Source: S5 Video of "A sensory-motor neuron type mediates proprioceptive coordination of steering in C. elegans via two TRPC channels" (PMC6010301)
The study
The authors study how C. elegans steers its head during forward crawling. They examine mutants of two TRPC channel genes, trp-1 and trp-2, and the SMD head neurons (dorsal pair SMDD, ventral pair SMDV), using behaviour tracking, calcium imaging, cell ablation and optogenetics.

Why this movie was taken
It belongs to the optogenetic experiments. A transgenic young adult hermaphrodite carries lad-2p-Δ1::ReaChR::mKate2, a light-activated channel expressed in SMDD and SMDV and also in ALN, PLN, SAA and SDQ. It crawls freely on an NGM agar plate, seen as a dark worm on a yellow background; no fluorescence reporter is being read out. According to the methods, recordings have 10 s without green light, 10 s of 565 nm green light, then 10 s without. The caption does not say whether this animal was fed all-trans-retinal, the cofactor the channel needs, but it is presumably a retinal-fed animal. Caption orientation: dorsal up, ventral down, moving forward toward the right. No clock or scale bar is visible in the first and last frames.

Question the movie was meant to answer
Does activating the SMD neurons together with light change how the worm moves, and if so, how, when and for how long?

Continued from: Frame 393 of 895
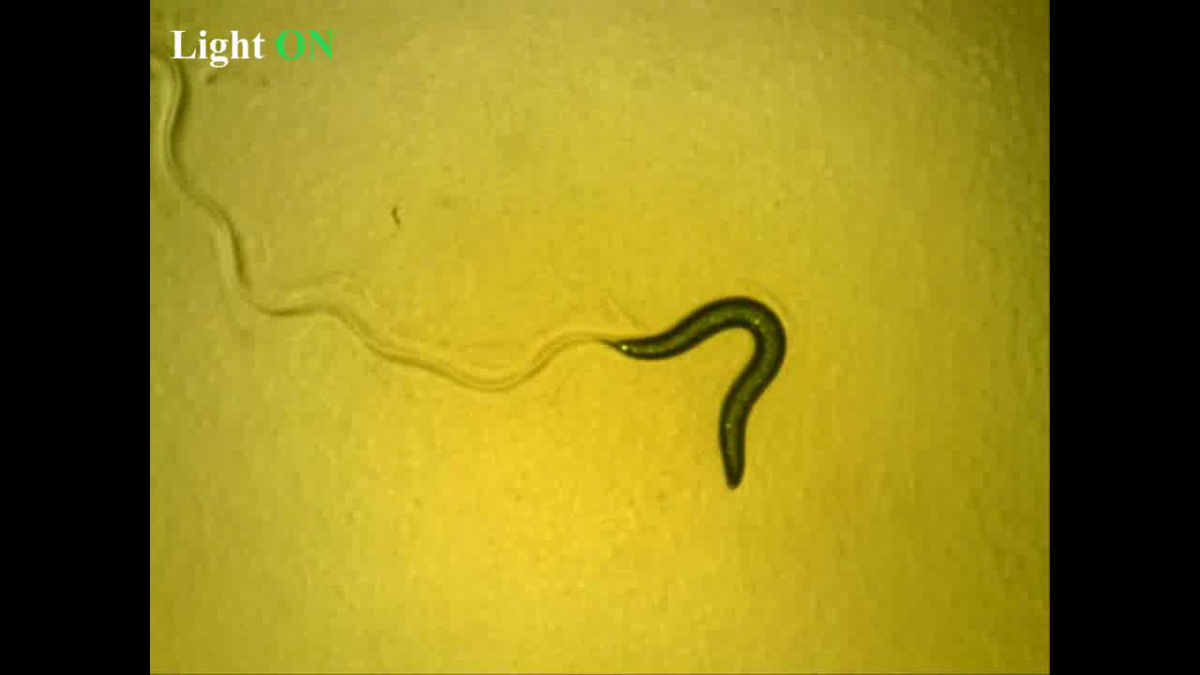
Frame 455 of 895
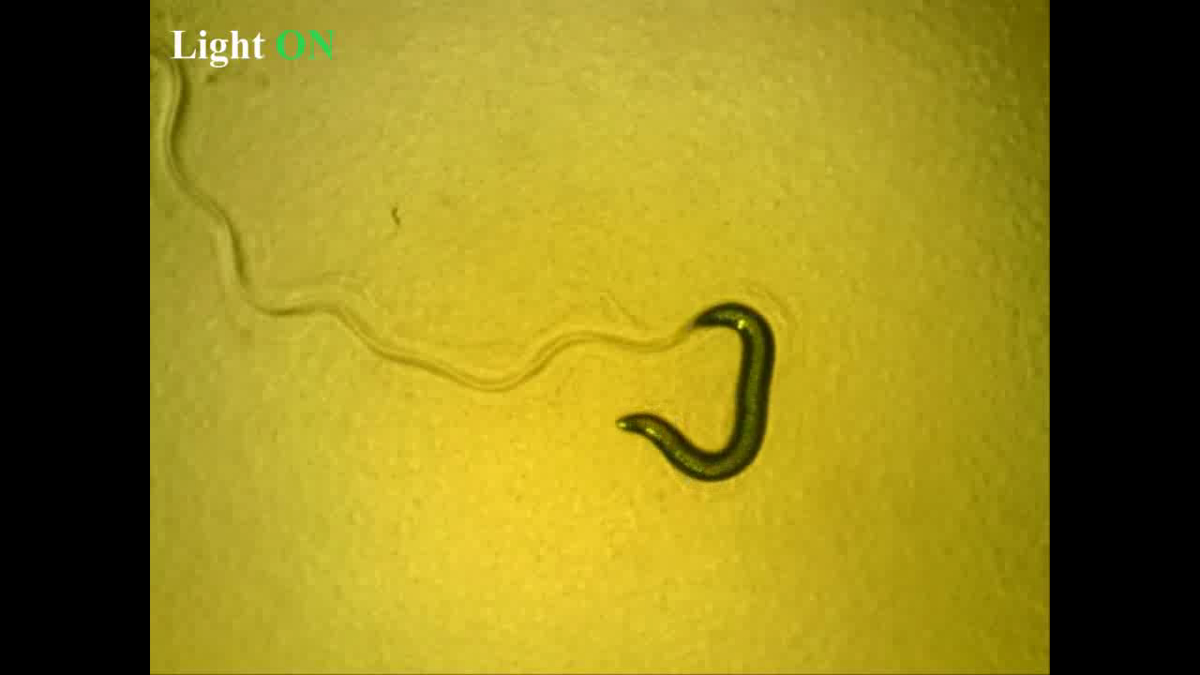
The illuminated head circuit drives a second deep ventral turn, starting from a slightly dorsal head. The nose tips ventrally by frame 403, the bend spreads into the neck by 424, and the head hooks back toward the trunk by 434 to 445. This turn began about 3 s into the light (if the movie spans 30 s), so carry-over from the pre-light swing cannot explain it. My suggestion that joint SMDD and SMDV drive limits swings to both sides now looks wrong: only the dorsal swing is shallow.

Ventral output therefore probably dominates, perhaps through stronger SMDV expression or coupling, though SAA or a spontaneous turning bout could contribute. Alternation survives: by 455 the head has quickly unbent and its tip turns dorsally.

Forward waves persist, with the tail drawn into the first ventral bend. Yet the intervening dorsal bend flattens to a nearly straight trunk, and two ventral turns have roughly reversed the worm's heading without backward crawling.

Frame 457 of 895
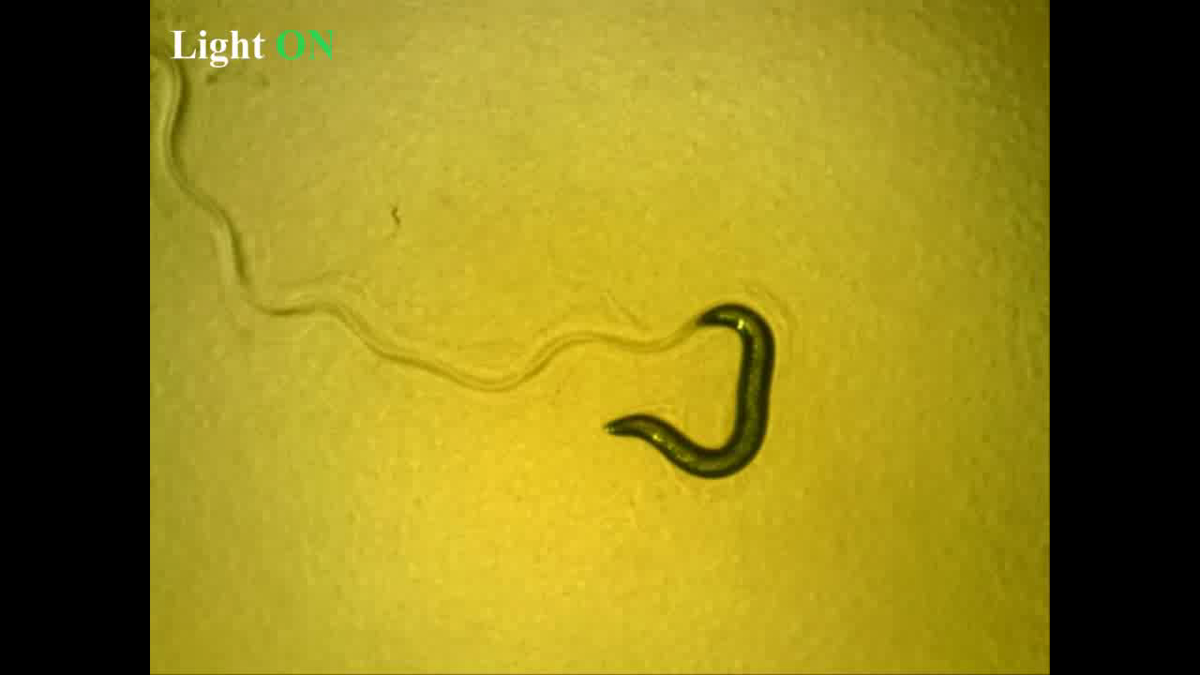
The head circuit keeps swinging out of the second ventral turn under light. The nose slides forward about twice as far as the tail draws along its groove, so head and neck unbending adds to a brisk whole-body advance. Dorsal head muscle is probably shortening as ventral muscle relaxes. The switch began near frame 445, so the head has gone from its deepest ventral hook to a dorsal bend in about half a second if the movie spans 30 s, while SMDD and SMDV are presumably both being depolarized.

The deep ventral bend stays nearly fixed on the agar behind the neck, and the trunk keeps its shape. The dorsal bend has so far reached only the head, too soon to tell whether it will stay shallow like the last one. This step supports continued alternation but adds nothing about why ventral turns are deeper.

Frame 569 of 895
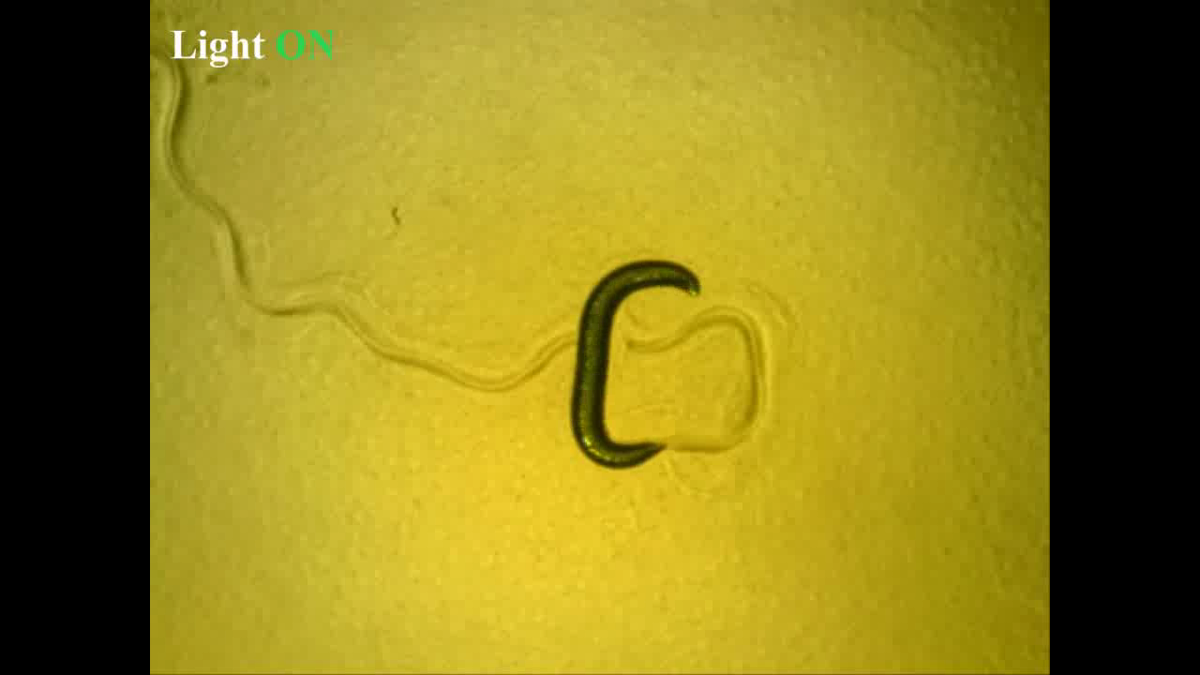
The illuminated head circuit drives two more deep ventral turns, so the worm now circles ventrally while still crawling forward. The head makes a clear dorsal bend until about frame 470, hooks ventrally by 494 and curls furthest back toward the trunk near 503. It is already opening by 513 and unbent by 532, then turns ventrally again by 550 and curls deeper through 569. The nose has by now swung through close to a full circle since onset, and the trunk through about three quarters of one.

The dorsal bend left open at frame 457 flattens as it passes back, and the next one, shallow at the neck around 532, also straightens. Alternation therefore persists but is lopsided, probably because ventral output, perhaps from SMDV, outweighs dorsal output at head and neck muscle. Four such turns during light make a chance turn less likely, though a spontaneous circling bout or SAA input remains possible.

The tail follows the path through the earlier bends, so the trunk's motor circuit still propagates the wave and the head's asymmetry becomes a curved track. Crawling is at its fastest so far, near 20% of body length per second, and ventral turns now recur about every 2 s. Nearly 9 s into the light, if the movie spans 30 s, the ventral bias persists, but the turn in progress has reached only about 120 degrees, against 180 to 190 in the first three.

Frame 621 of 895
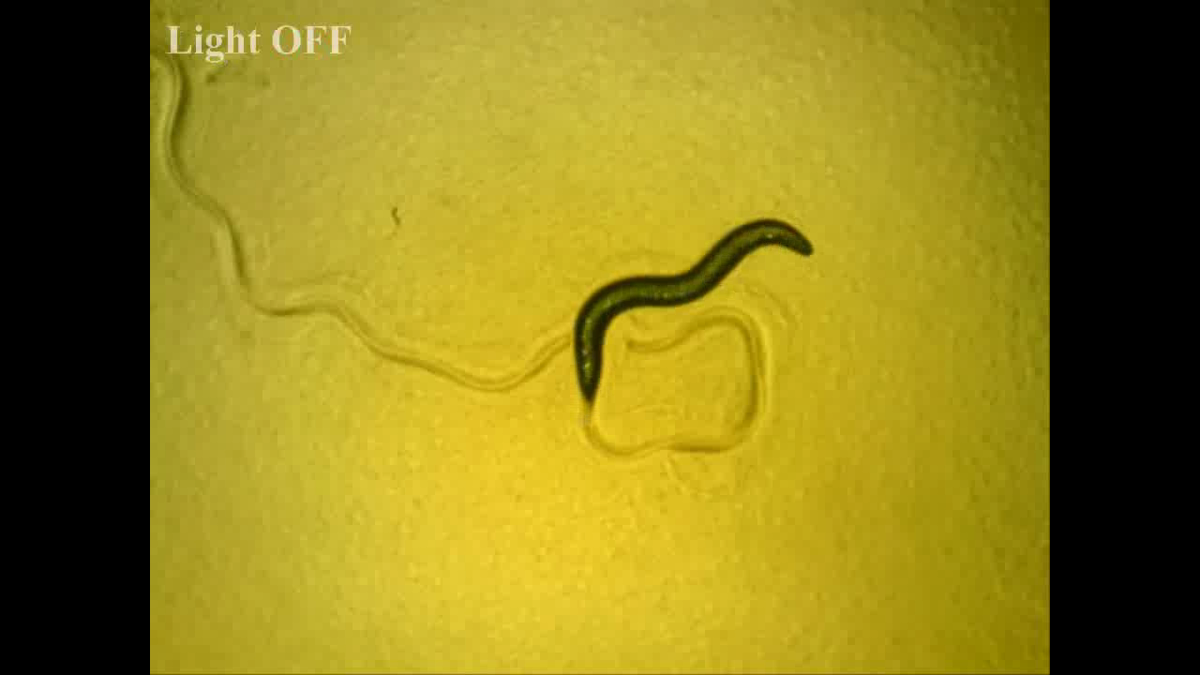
The head circuit breaks out of its ventral circling with a clear dorsal swing while the light is still on. The fourth ventral turn ends at about 130 degrees, shallower than the first three. The nose unbends by frame 578, tips dorsally by 586 and holds a pronounced dorsal bend through 595 to 604, only slightly deeper than the best earlier dorsal swing under light. Dorsal muscle, probably with SMDD input, can therefore still win during illumination, and the ventral bias weakens over these last cycles. ReaChR desensitization or synaptic depression could explain that, as could ordinary cycle-to-cycle variation.

The stronger change lies behind the head: the dorsal bend survives at roughly half its depth as it passes toward the trunk, where earlier ones under light nearly vanished. The last ventral bend stays nearly fixed on the agar and the tail leaves the older one. Propulsion remains fast, near 20% of body length per second, so the speed-up outlasts the deepest turning, and the path opens away from the circle.

The nose tips ventrally by about 609 with the worm still visibly lit, and the head bend deepens to its ordinary unstimulated size by 621. This swing is therefore not an offset response; whether normal alternation returns must be judged from the cycles ahead.

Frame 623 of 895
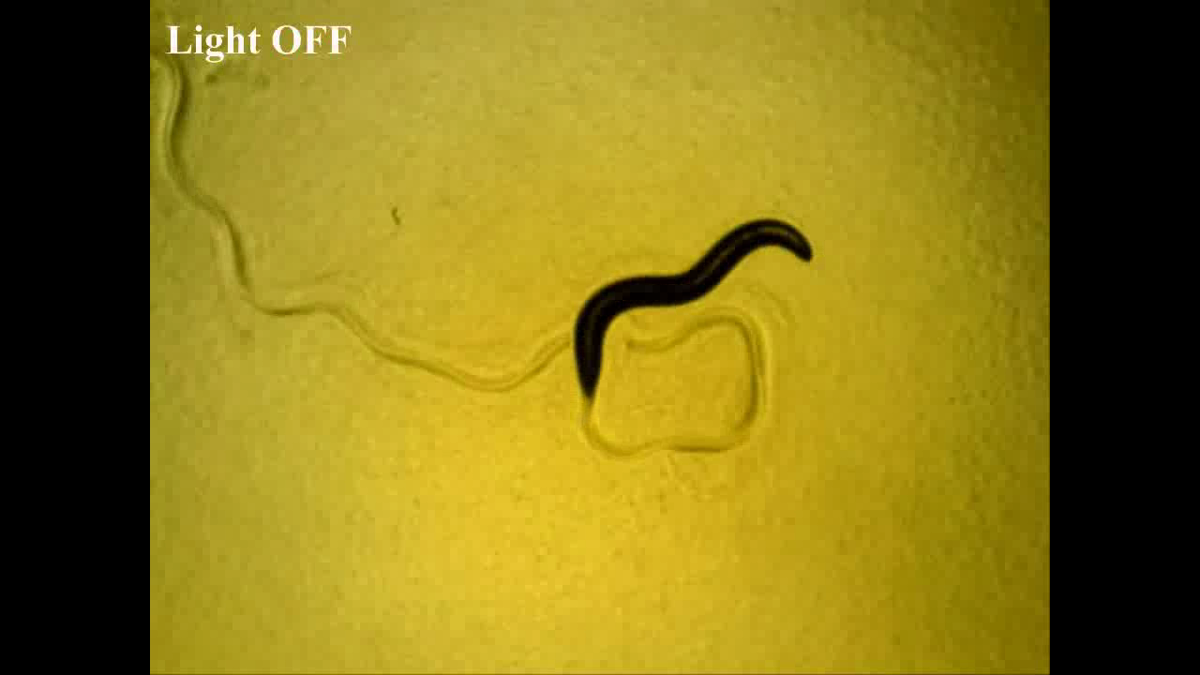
The SMD neurons and the other ReaChR-expressing cells have probably just lost their stimulus: the body darkens abruptly between frames 621 and 623, the reverse of its brightening at onset. Light therefore lasted through frame 621, although the "Light OFF" label had already begun to fade in. That gives just over 10 s of illumination if the movie spans 30 s, matching the protocol.

Head muscle shows no separate response to offset. The nose curls slightly further ventrally, continuing the swing that began around frame 609 under light, while the trunk bends stay nearly fixed and the tail slips forward a little. In other work ReaChR closes slowly, with a time constant near 150 ms (PMC5090658), so SMDD and SMDV may still be partly depolarized about 70 ms later. This ventral bend may therefore carry over from the light period; the test of recovery is whether later dorsal and ventral swings become balanced.

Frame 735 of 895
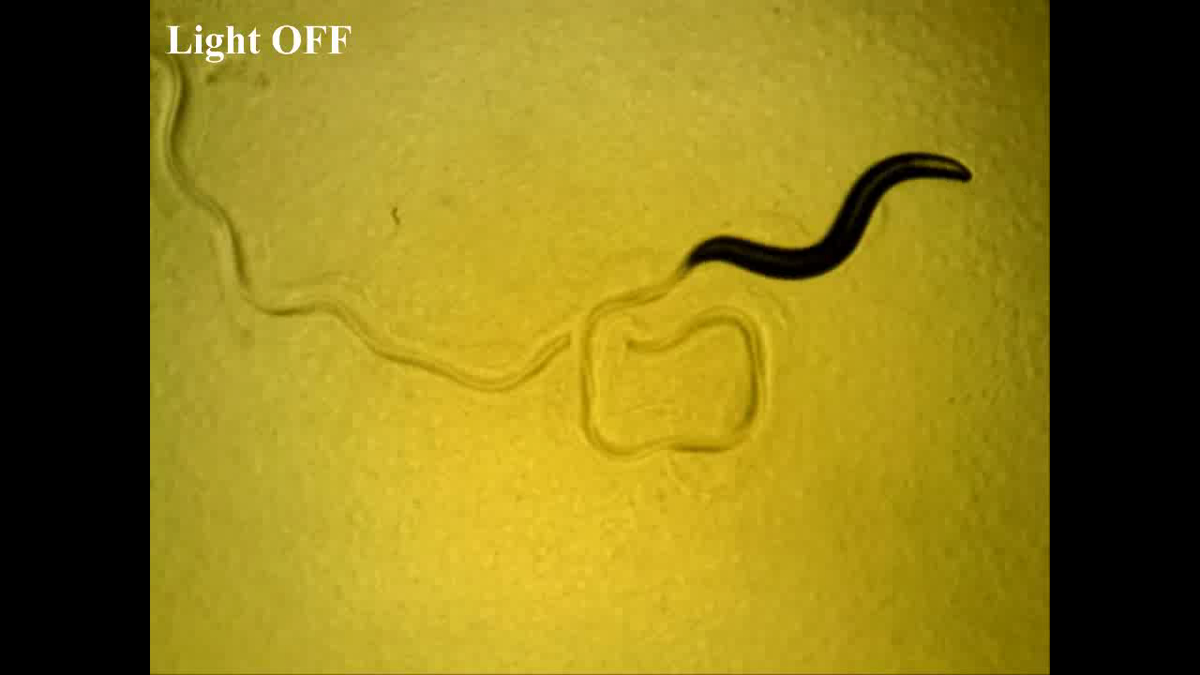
With the stimulus gone, the head circuit returns to a more balanced alternation. The ventral bend carried over from the light period turns the head through only about 100 degrees and opens by frame 642 without curling back toward the trunk. The nose tips dorsally by 650, and the dorsal bend deepens to about 90 degrees near 687, clearly exceeding the dorsal swings during circling. Dorsal head muscle is probably again contracting against relaxed ventral muscle, as SMDD and SMDV regain opposite phases once ReaChR closes. By 705 the nose turns ventrally, and the ventral bend at 735 is of similar size to the dorsal one.

The new dorsal bend passes into midbody without flattening and stays nearly fixed on the agar, while the tail leaves the last deep ventral bend of the circle. Crawling slows a little but, at about 15% of body length per second, is still well above its average before light, so speed recovers more slowly than head symmetry. The track now runs away from the loop instead of closing ventrally.

This fits a reversible light effect, but the bias had already weakened about a second before offset, so desensitization or the chance end of a turning bout remains possible.

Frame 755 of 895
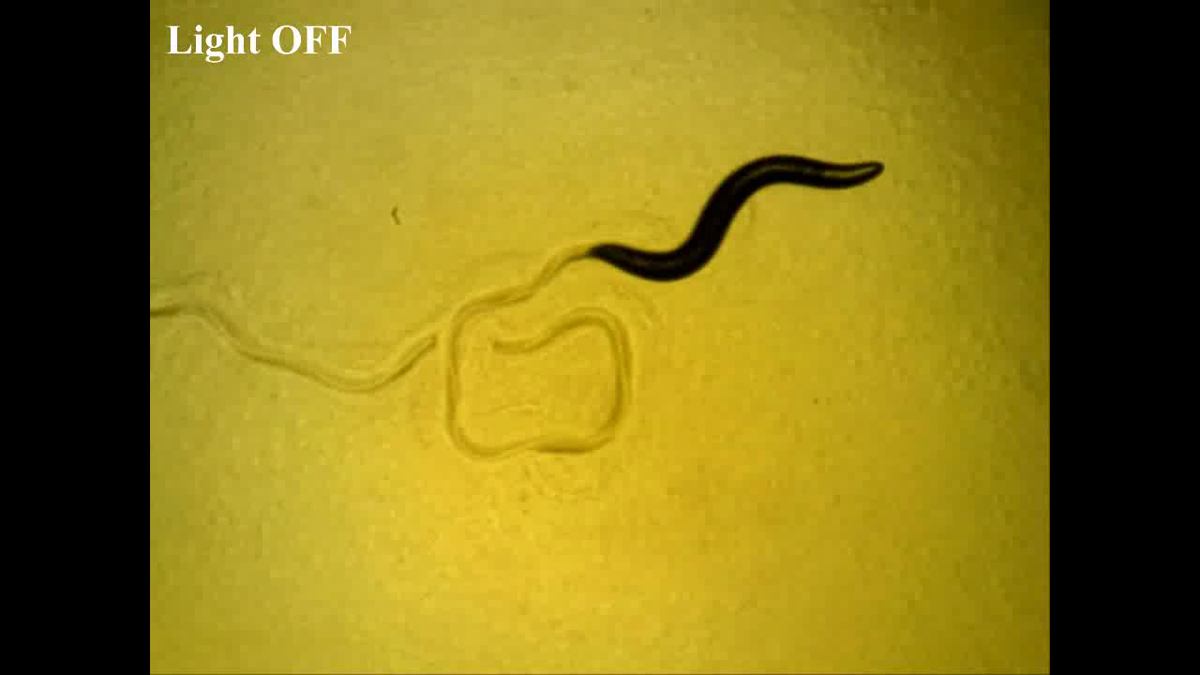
With the stimulus off, the head circuit ends the ventral swing at a moderate bend and switches back to dorsal. The nose stays ventral through about frame 745, tips dorsally by 748, and forms a clear though still shallow dorsal bend by 755. Dorsal head muscle is probably taking over from the tip backward, with SMDD among the motor neurons recruited as SMDV quiets.

The informative point is where the ventral swing stopped: it never hooked back toward the trunk as it did repeatedly under light. That strengthens the case for recovery. The dorsal switch adds less, because the nose also tipped dorsally after the illuminated turns; whether this bend deepens and survives into the trunk matters more.

The ventral bend now lies behind the neck and the earlier dorsal bend moves toward the tail, both nearly fixed on the agar as the worm advances roughly a tenth of its length. Propulsion thus continues with little slip.

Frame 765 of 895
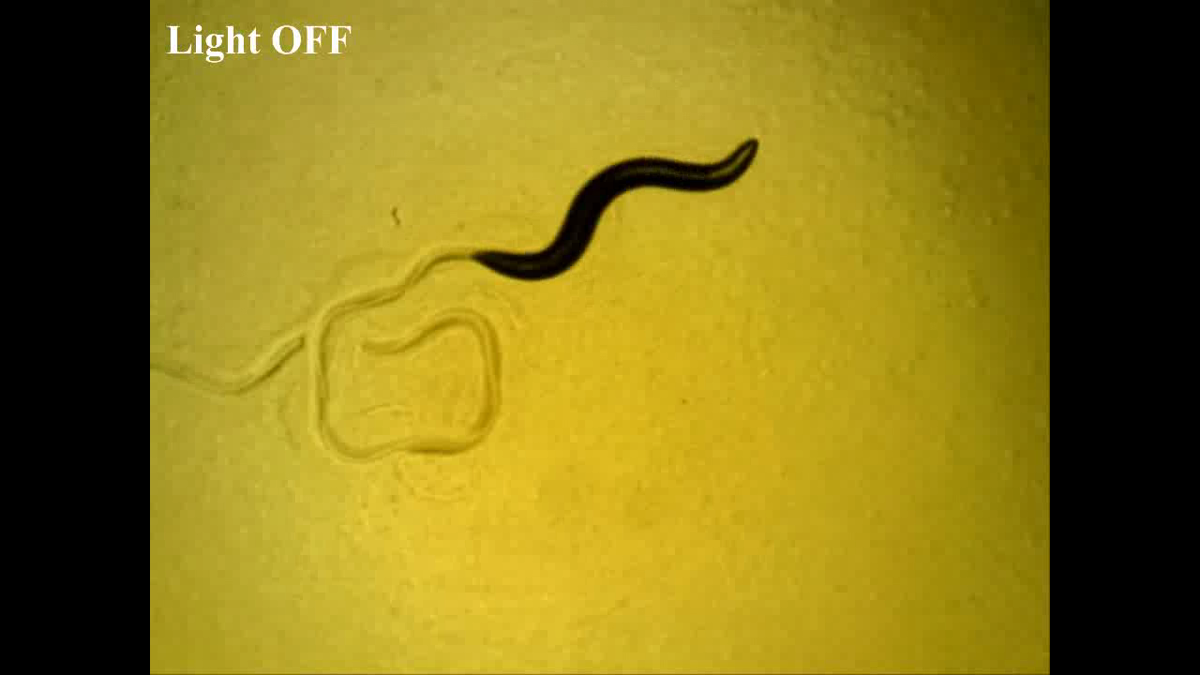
The head circuit carries its dorsal swing further with the light off, so the bend left shallow at frame 755 becomes pronounced. The nose tip turns up quickly through frame 760, then more gradually to 765 as the bend takes in more of the anterior head. Dorsal head muscle is probably still shortening, with SMDD among the motor neurons driving it, while ventral muscle, including SMDV's targets, relaxes.

This bend already looks deeper than most dorsal swings during the illuminated circling, which answers half of the question raised in the last note and modestly supports recovery of dorsal output. It has not yet passed into the trunk, so whether it survives there is still open, and the one strong dorsal swing late in the light means depth alone is not decisive.

The trunk bends stay nearly fixed on the agar while the body slides through them by about 7% of its length; the apparent backward shift is the plate being recentred. That is a brisk pace for about a third of a second, so here the head swing and propulsion proceed together, unlike the early stall.

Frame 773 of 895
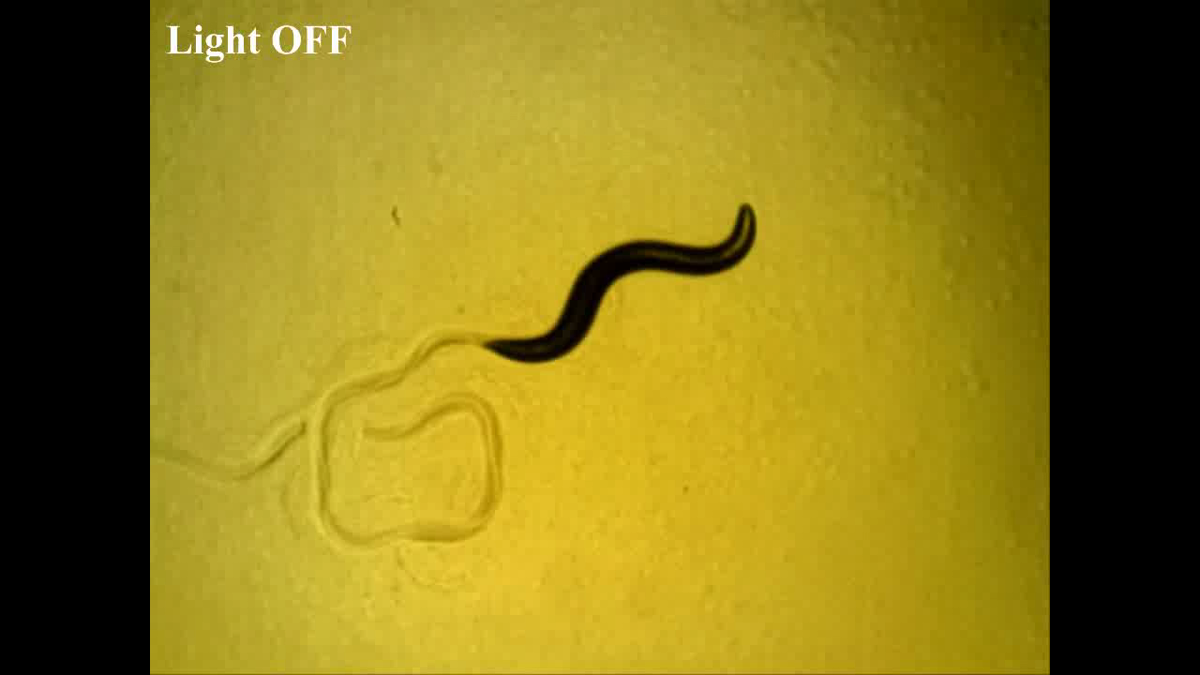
The head circuit keeps driving the dorsal swing with the light off, and the bend has become a hook. The nose points obliquely forward at frame 765, turns steeply dorsal by 768, and by 773 is at about a right angle to the neck, its tip tilting slightly back. Dorsal head muscle is therefore probably still shortening against relaxed ventral muscle, with SMDD among the neurons recruiting it.

This bend is now slightly deeper than the moderate ventral bend before it, so the ventral dominance of the illuminated circling is absent in this cycle. That supports recovery of dorsal output, though "balanced" may be too simple: a rebound after ReaChR closes or a spontaneous deep swing, as in the baseline, could produce it.

The curl is confined to the head and anterior neck. Trunk bends stay nearly fixed on the agar while the body slides on through them by about 5% of its length, so survival of this bend in the trunk remains untested.

